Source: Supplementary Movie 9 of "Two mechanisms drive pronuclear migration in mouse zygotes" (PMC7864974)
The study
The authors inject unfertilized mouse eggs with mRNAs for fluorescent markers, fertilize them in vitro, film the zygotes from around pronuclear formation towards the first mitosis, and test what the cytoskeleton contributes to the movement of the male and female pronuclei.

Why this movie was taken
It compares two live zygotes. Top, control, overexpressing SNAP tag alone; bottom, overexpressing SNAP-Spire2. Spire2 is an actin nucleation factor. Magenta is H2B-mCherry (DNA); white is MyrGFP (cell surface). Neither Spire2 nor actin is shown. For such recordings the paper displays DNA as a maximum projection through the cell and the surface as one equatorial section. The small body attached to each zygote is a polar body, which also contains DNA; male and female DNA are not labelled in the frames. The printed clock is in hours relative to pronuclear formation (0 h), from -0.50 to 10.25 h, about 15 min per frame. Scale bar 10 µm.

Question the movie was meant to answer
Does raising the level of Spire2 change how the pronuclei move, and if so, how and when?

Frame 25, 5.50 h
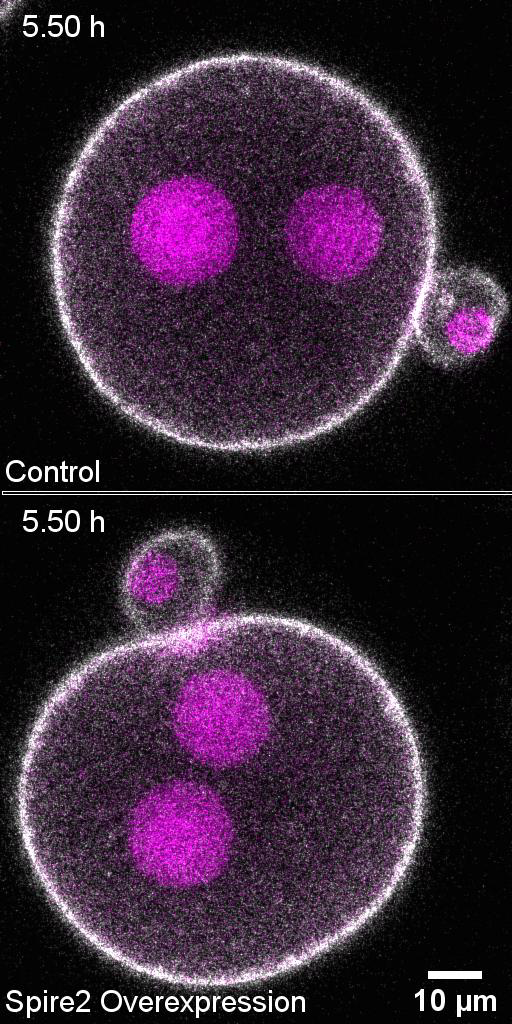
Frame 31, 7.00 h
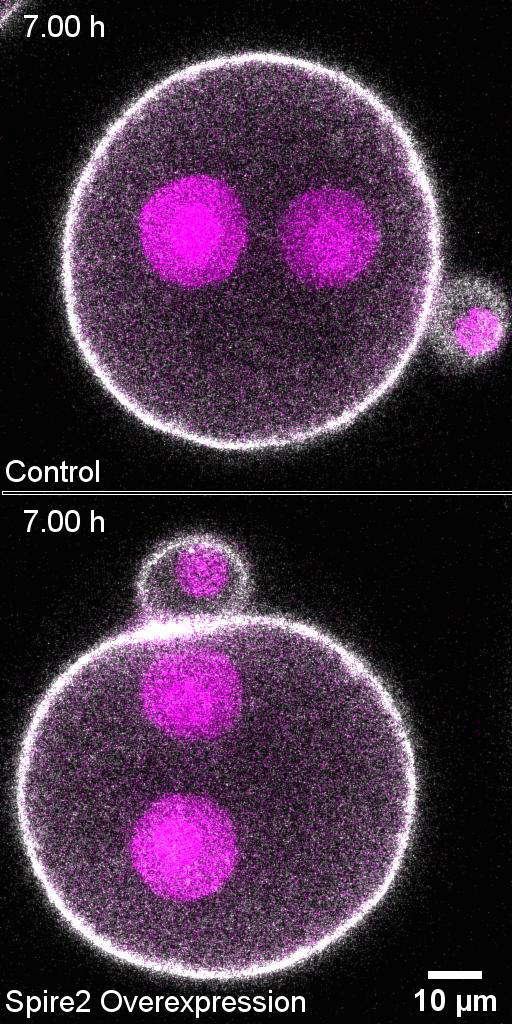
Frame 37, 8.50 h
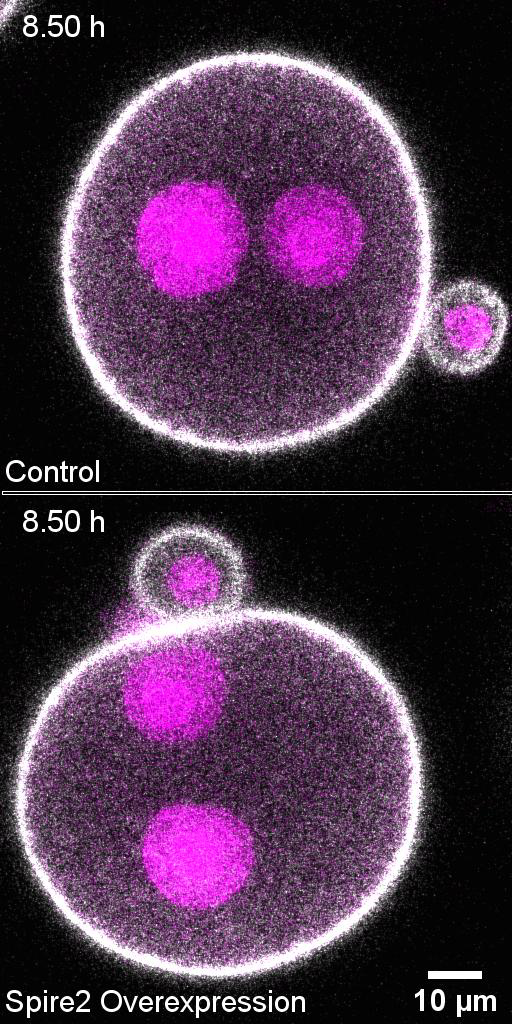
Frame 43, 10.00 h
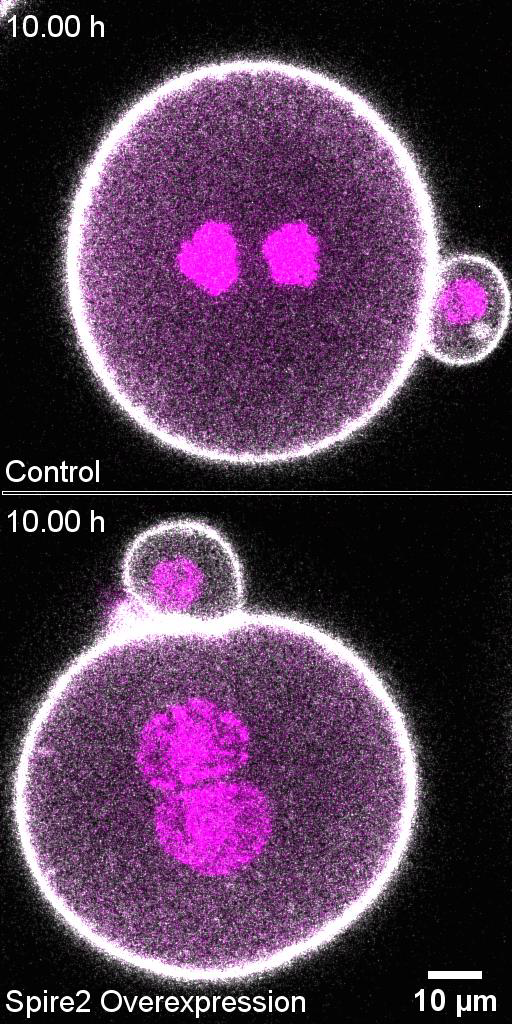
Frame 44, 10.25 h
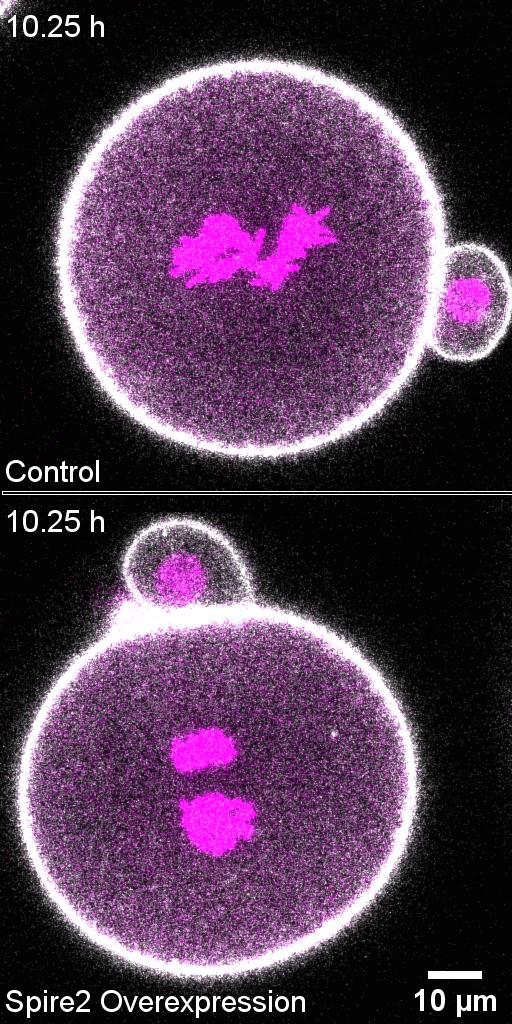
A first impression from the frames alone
Wide-apart pronuclei close in on each other almost symmetrically in a late burst, with their midpoint nearly fixed. Seen: after hours at about 31 µm apart, both pronuclei move by similar amounts (roughly 4-5 µm each in the fastest 15 min, frames 41-42), and their midpoint shifts by only about 2 µm. The control pair, separated by a much smaller gap, makes contact at almost the same clock time (9.50-9.75 h). Inference: this looks like a mutual, cell-cycle-timed pull between pronuclei rather than faster centring, and its timing does not depend on how far apart they were. It could be microtubules bridging the two nuclei near mitotic entry, or loss of a cytoplasmic actin restraint. The cause is not visible. The notes describe the approach but not its symmetry or the shared contact time.

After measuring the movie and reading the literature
Far-apart egg nuclei rush together before dividing
In one fertilised mouse egg with extra Spire2, the two parental nuclei sat far apart for hours and then, seen in projection, closed about 12 micrometres in half an hour just before their envelopes broke down; the cause is untested, and the approach is too uneven to show that they pull on each other.

One zygote carries this finding: 1 of 1 Spire2 zygotes filmed to envelope breakdown. No depth data, cytoskeletal marker or acute inhibition is available, so cause is untested.

Seen: raising Spire2 hurries the male pronucleus inward early on. In this cell the pronuclei nearly touched at 2.25 h (17.4 µm between centres), drew apart to about 31 µm, and stayed there until 9.25 h. They then closed to 26.7, 18.5 and 15.6 µm in successive 15 min frames, while their chromatin turned mottled. The fastest step, 8.2 µm, far exceeds the earlier 0.86 µm scatter. The late burst is real in projection.

Its symmetry is fragile. From 9.25 to 9.75 h the advances are 6.6 and 6.3 µm, but step by step they are 1.1 vs 3.1, 5.5 vs 3.2 and 2.9 vs 0.2 µm. Starting one frame earlier gives 8.0 vs 4.5. The midpoint shifts 1.0 µm in the first half hour, 2.6 µm by 10.0 h.

Nor would symmetry show a mutual pull. At 9.25 h the pronuclei lay 15.7 and 16.5 µm from the cell centre, on nearly opposite sides, so independent centring would look even too. Over the whole approach centring predicts a midpoint shift of 2.3 µm, mutual pull 0.9; 2.6 was seen. Against that, over the first half hour the observed 1.0 lies midway between the models (1.9 and 0.2), and the upper pronucleus heads for its partner rather than the centre. I lean to centring without excluding a pull.

Contact at 9.5-9.75 h holds in both cells of this movie. It is no rule: the Movie 15 DMSO pair touches four hours before breakdown, and the Movie 11 Spire2 pair by about 5.5 h.

Mechanism is inference. A Movie 15 nocodazole zygote shows no burst through 11.0 h, which fits microtubules; but its chromatin masses then converge 5.9 µm in half an hour as they condense, so some convergence needs no intact microtubule network, and it lacks extra Spire2. Release of an actin restraint fits as well, since the meshwork is dismantled around breakdown.

The paper's Fig. 5 follows this pair to 2 h and Spire2 averages to 4 h. Supplementary Figures were unavailable and may hold late tracks. The nearest paper opened, PMC4725770, describes gathering of chromosomes after breakdown. What is left as new is fast approach of intact pronuclei before it, which my searches did not find. 3D tracks of Spire2 zygotes with both pronuclei on one side of the centre would separate centring from mutual pull.

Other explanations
1. Mutual pull through microtubules between the pronuclei, about 25%. For: small midpoint shift and the upper pronucleus's heading over 9.25-9.75 h. Against: the lower pronucleus is 10° off the centre and 26° off its partner; whole-window midpoint shift fits centring; unequal advances.
2. Release of an actin restraint, or end of Spire2-driven outward push, about 25%; compatible with either force. For: the pair nearly touched at 2.25 h (17.4 µm) and moved apart to 31 µm in the Spire2 cell, not the control; actin meshwork dismantled around breakdown (PMC4725770). Against: no direct evidence; actin and Spire2 not shown.
3. Rotation into depth as the main cause, about 5%: needs about 25 µm of depth; seam against.
4. Contact clock independent of separation: 2 of 2 cells in this movie agree, but the Movie 15 DMSO pair (about 4 h before breakdown) and Movie 11 Spire2 pair (by about 5.25-5.75 h, in projection) do not. Not supported as a rule.

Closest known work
Nearest, PMC4725770 (Chaigne 2016; opened, passages): mouse pronuclei can be 30 µm apart at the end of migration; after breakdown the chromosome sets are brought together over about 1 h, about 10 µm each; they do not merge in nocodazole; actin meshwork dismantled around breakdown. Left as new: fast approach of intact pronuclei before breakdown, in one Spire2 zygote.
PMC7864974 (source; opened): microtubule/dynein centring and Spire2 overshoot; no late fast phase in the parts seen.
PMC8563290 (bovine; opened, passages): pronuclei close before breakdown in 20/21 zygotes, some over 30 µm apart at mitosis onset; no late burst found.
PMC7072840 and PMC8713988: search hits, not opened.

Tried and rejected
Symmetry as proof of mutual pull: rejected; it depends on the window, and pronuclei starting equally far from the centre (15.7, 16.5 µm at 9.25 h) would centre symmetrically. Distance-independent contact clock: rejected as a rule. Stage drift: positions are cell-referenced. Squeezing: equivalent radius 39.6-40.2 µm over 9.25-10.25 h. Nuclear stretching toward the partner: not above earlier frames. Nocodazole as a clean negative: rejected, because convergence occurs around breakdown. The first tracking script gave no output. Shape at 10.0 h was not used, as touching nuclei distort the masks.

